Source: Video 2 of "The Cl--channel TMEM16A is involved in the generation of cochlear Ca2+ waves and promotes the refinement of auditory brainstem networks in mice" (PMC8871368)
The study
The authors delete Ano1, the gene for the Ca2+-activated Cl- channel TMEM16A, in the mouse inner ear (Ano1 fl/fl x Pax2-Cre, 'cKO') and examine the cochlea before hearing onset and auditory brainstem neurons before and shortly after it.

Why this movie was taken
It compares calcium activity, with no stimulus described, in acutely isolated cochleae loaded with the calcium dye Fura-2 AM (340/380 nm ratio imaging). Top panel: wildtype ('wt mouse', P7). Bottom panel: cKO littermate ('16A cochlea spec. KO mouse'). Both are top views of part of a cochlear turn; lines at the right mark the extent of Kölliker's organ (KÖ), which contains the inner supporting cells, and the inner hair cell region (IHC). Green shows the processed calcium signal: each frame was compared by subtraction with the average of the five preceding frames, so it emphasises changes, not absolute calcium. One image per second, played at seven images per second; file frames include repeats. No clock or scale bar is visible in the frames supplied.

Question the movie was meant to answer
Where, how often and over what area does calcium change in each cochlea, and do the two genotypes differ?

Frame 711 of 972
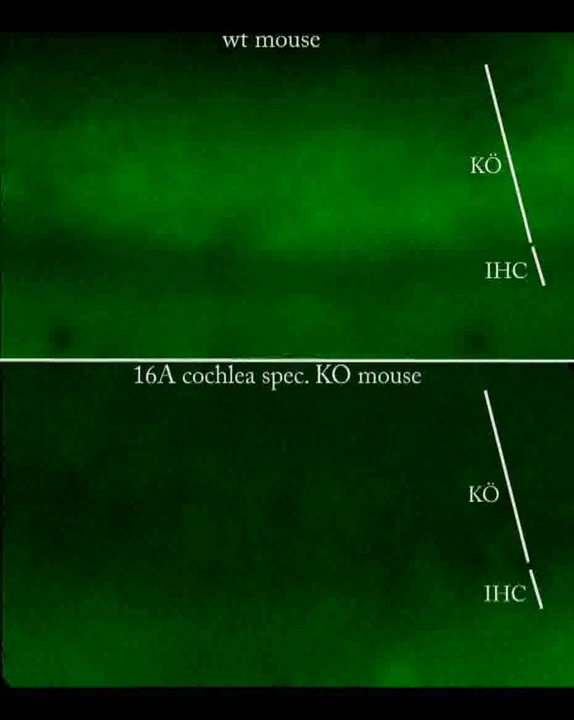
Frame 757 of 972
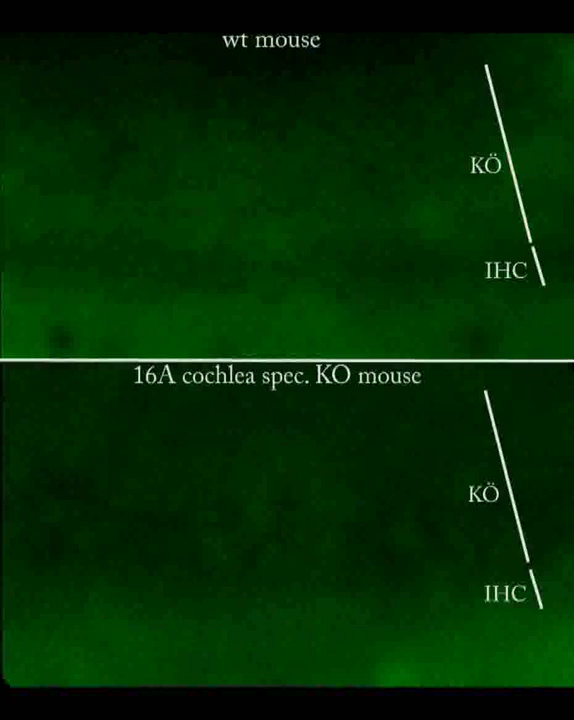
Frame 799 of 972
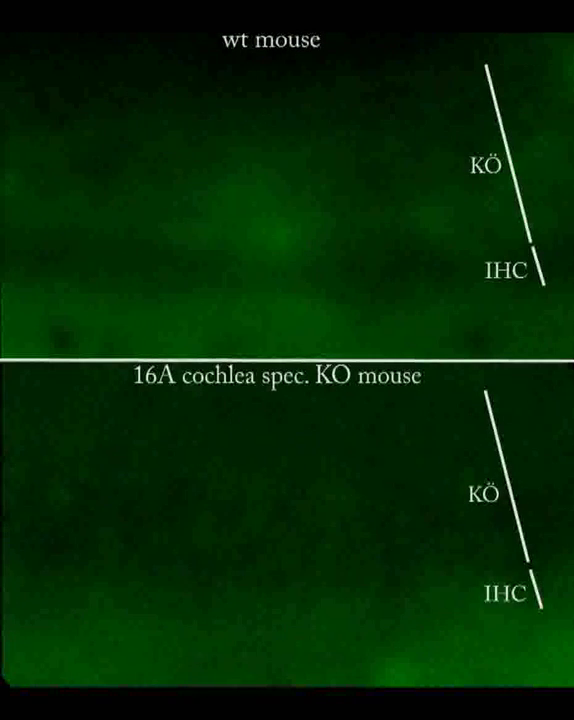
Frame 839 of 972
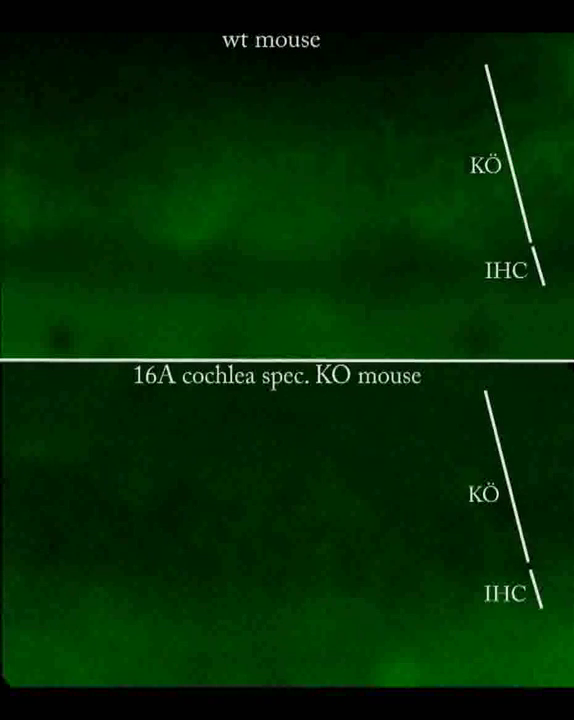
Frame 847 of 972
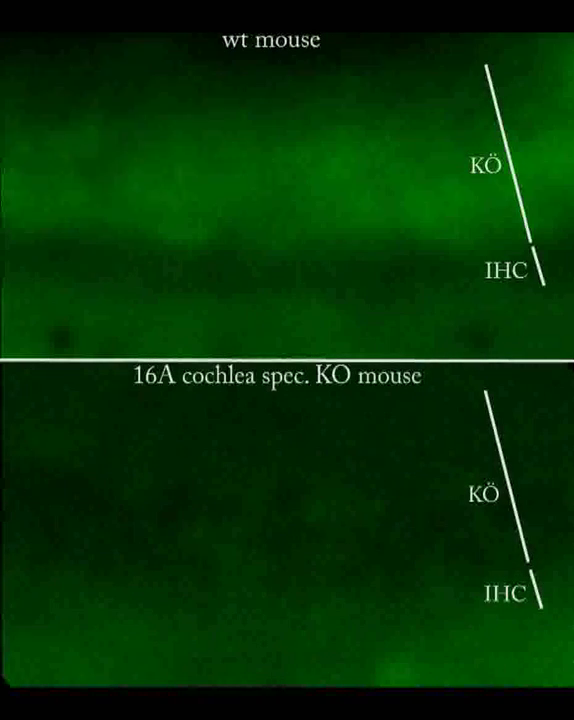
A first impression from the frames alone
Local ignition comes early but the organ-wide wave waits, as if a second step gates recruitment. Seen: in waves 1-5 a local patch precedes the broad band by only about 10-25 file frames (for example 195 to 217, 416 to 444, 555 to 577). In wave 6 local patches are present by 666 and the band by 711. In wave 7 a patch is present by 777, spreads slowly through 839, and the whole stretch fills only by 847-860. Broad peaks stay 108-144 frames apart although the seventh start comes only about 66 frames after the sixth peak. Inference: starting a local rise and recruiting the whole epithelium may be separate steps. Tissue-wide recovery (P2Y1, ER stores, Cl- gradient or cell volume) could set when the local rise is allowed to spread. This would also explain regular waves from changing start sites, and would make recruitment, the step missing in the knockout, the TMEM16A-sensitive one.

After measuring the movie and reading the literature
Long-delayed calcium waves did not spread from patches
In one normal mouse cochlea, two of seven broad calcium waves came long after a local calcium rise, but neither spread outward from that rise in a way this movie can resolve, so the wait need not mean that spreading was held back.

What cannot be tested comes first: a recovery gate needs timed ATP puffs or many raw recordings, and this is one cochlea with seven waves. The one test of cause possible here, whether the broad wave spreads from the waiting patch, came out against the gate in both long-delay waves.

In the young cochlea, supporting cells of Kölliker's organ produce calcium rises that stay local or sweep along the tissue. The first reader saw a local patch linger before the last two wildtype waves and proposed that tissue recovery decides when it may spread.

The delay is real. First patch to half filling took 4, 14, 20, 16, 22, 54 and 68 file frames in waves 1-7, and the two long values persist at three thresholds. Wave 1 has no convincing patch; wave 6 has two. Compression can shift slow starts by up to 12 frames, too little to matter.

Spread from the patch is seen in waves 2-4 and more weakly in wave 5: arrival grows with distance at every threshold tried (rho 0.19 to 0.71). In waves 6 and 7 it does not (-0.05 to 0.15, and -0.20 to -0.06). In wave 7 most early pixels lie to the right, about 92-94 px from the patch edge, though at the most sensitive level they are scattered. I first found the patch itself rising last; scaled to its own rise the lag is only 1-2 frames, within the image interval. So I claim no resolvable spread from the patch, not that it was overrun. A second faint spot on the right could be the true seed.

Early starts do go with long delays (rho -0.70 to -0.90, n=6), and filling times are steadier than shuffled delays predict (p 0.014-0.047). Both fit a gate. Both also follow if waves are regular and patches unrelated: simulation gives a median rho of -0.66. In the cell-volume movie 1 of 11 events had a long delay, and the relation holds only when a merged event is dropped (-0.74 against -0.26).

The broader idea is in print. The source says TMEM16A amplifies local transients into waves (Fig. 1 and its two supplements). The nearest outside paper, PMC13402436, describes local waves triggering fast Ano1-dependent recruitment.

My reading, about 55% likely and inferred: local rises and a fairly regular broad wave are loosely coupled, sometimes seed and wave, sometimes coincident. A recovery rhythm remains possible. One caution: the green behaves like plain intensity, not the five-frame difference in the legend.

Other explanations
1) Recovery gate (first reader). For: start-since-last-wave against delay rho -0.90, -0.77, -0.70 (p 0.015, 0.07, 0.12; n=6); Video 1 -0.74 (p=0.02) without one merged event. Against: -0.26 (p=0.48) with it; the correlation is largely built in; neither long-delay wave spreads from its patch. The deciding test, ATP puffs at set times, cannot be run here. Likelihood 0.2.
2) A very fast trigger wave ('Ca2+ lightning', PMC13402436). For: most of the band rises within a few images. Against: no stripe seen, the published trigger is an unusually bright wave whereas this patch is dim, and one image per second is too coarse. Likelihood 0.12.
3) A second spot at x~425, y~235 is the true seed of wave 7, which would make its real delay short. For: present from about 753 and near the early right side. Against: it stays flat until 833, and upper-right pixels rise as early or earlier (at 839, +9.0 against +2.9). Likelihood 0.08, and it would also refute the long wait.
4) Damaged or chronically active site making the patch: flickers at 757-769, stays raised after wave 7 and rises again at the end; PMC11695946 attributes very large explant waves to likely damage. Compatible with the best explanation. As sole account 0.05.
5) Codec or display artefact: rejected as the source of the delay, since the patch spans at least five key frames.

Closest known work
PMC8871368 (source; opened, passages): same local-to-wave amplification needing TMEM16A and purinergic signalling. Differs: no delay or start-site measurement.
PMC13402436 (nearest outside paper; opened, passages plus a long section): in cochleae mostly from rat, a bright hotspot wave triggers a fast signal (about 70 µm/s) and then many waves, lost without Ano1. Same: local start and fast recruitment as separate Ano1-dependent steps. Differs: follow-on is immediate, and no recovery gate in what I read.
PMC7015667 (opened, passages): P2RY1 and store release needed for coordinated activity; no delay measure seen.
PMC11695946 (opened, passages): in vivo waves faster and smaller; very large explant waves probably damage responses.
PMC13237392 (opened, passages): review; what starts ATP release is unanswered.
PMC6312409 (opened, passages): adult cochlea, two wave classes, the slow one about every 10 min.
PMC6262317, PMC8455828 and PMC4156998 were seen only as search entries.
Left as new: only that 2 of 7 waves had a long-lived patch beforehand and did not resolvably spread from it.

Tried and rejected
My own first reading, that the wave 7 patch was clearly overrun last: narrowed, because the lag falls to 1-2 frames after scaling to each pixel's rise. Delay-recovery correlation as evidence for a gate: rejected, since unrelated patches with a regular wave reproduce it. Shuffled delays: significant but not specific to a gate. Codec artefact: adds up to 12 frames, cannot make a 60-frame delay. Every wave entering from outside: rejected for waves 2-4. Absolute speed: not given, since frame rate and scale are not in the movie. Not possible: puff timing, raw ratio data, larger field, and a knockout test, as the cKO panel has no broad waves.

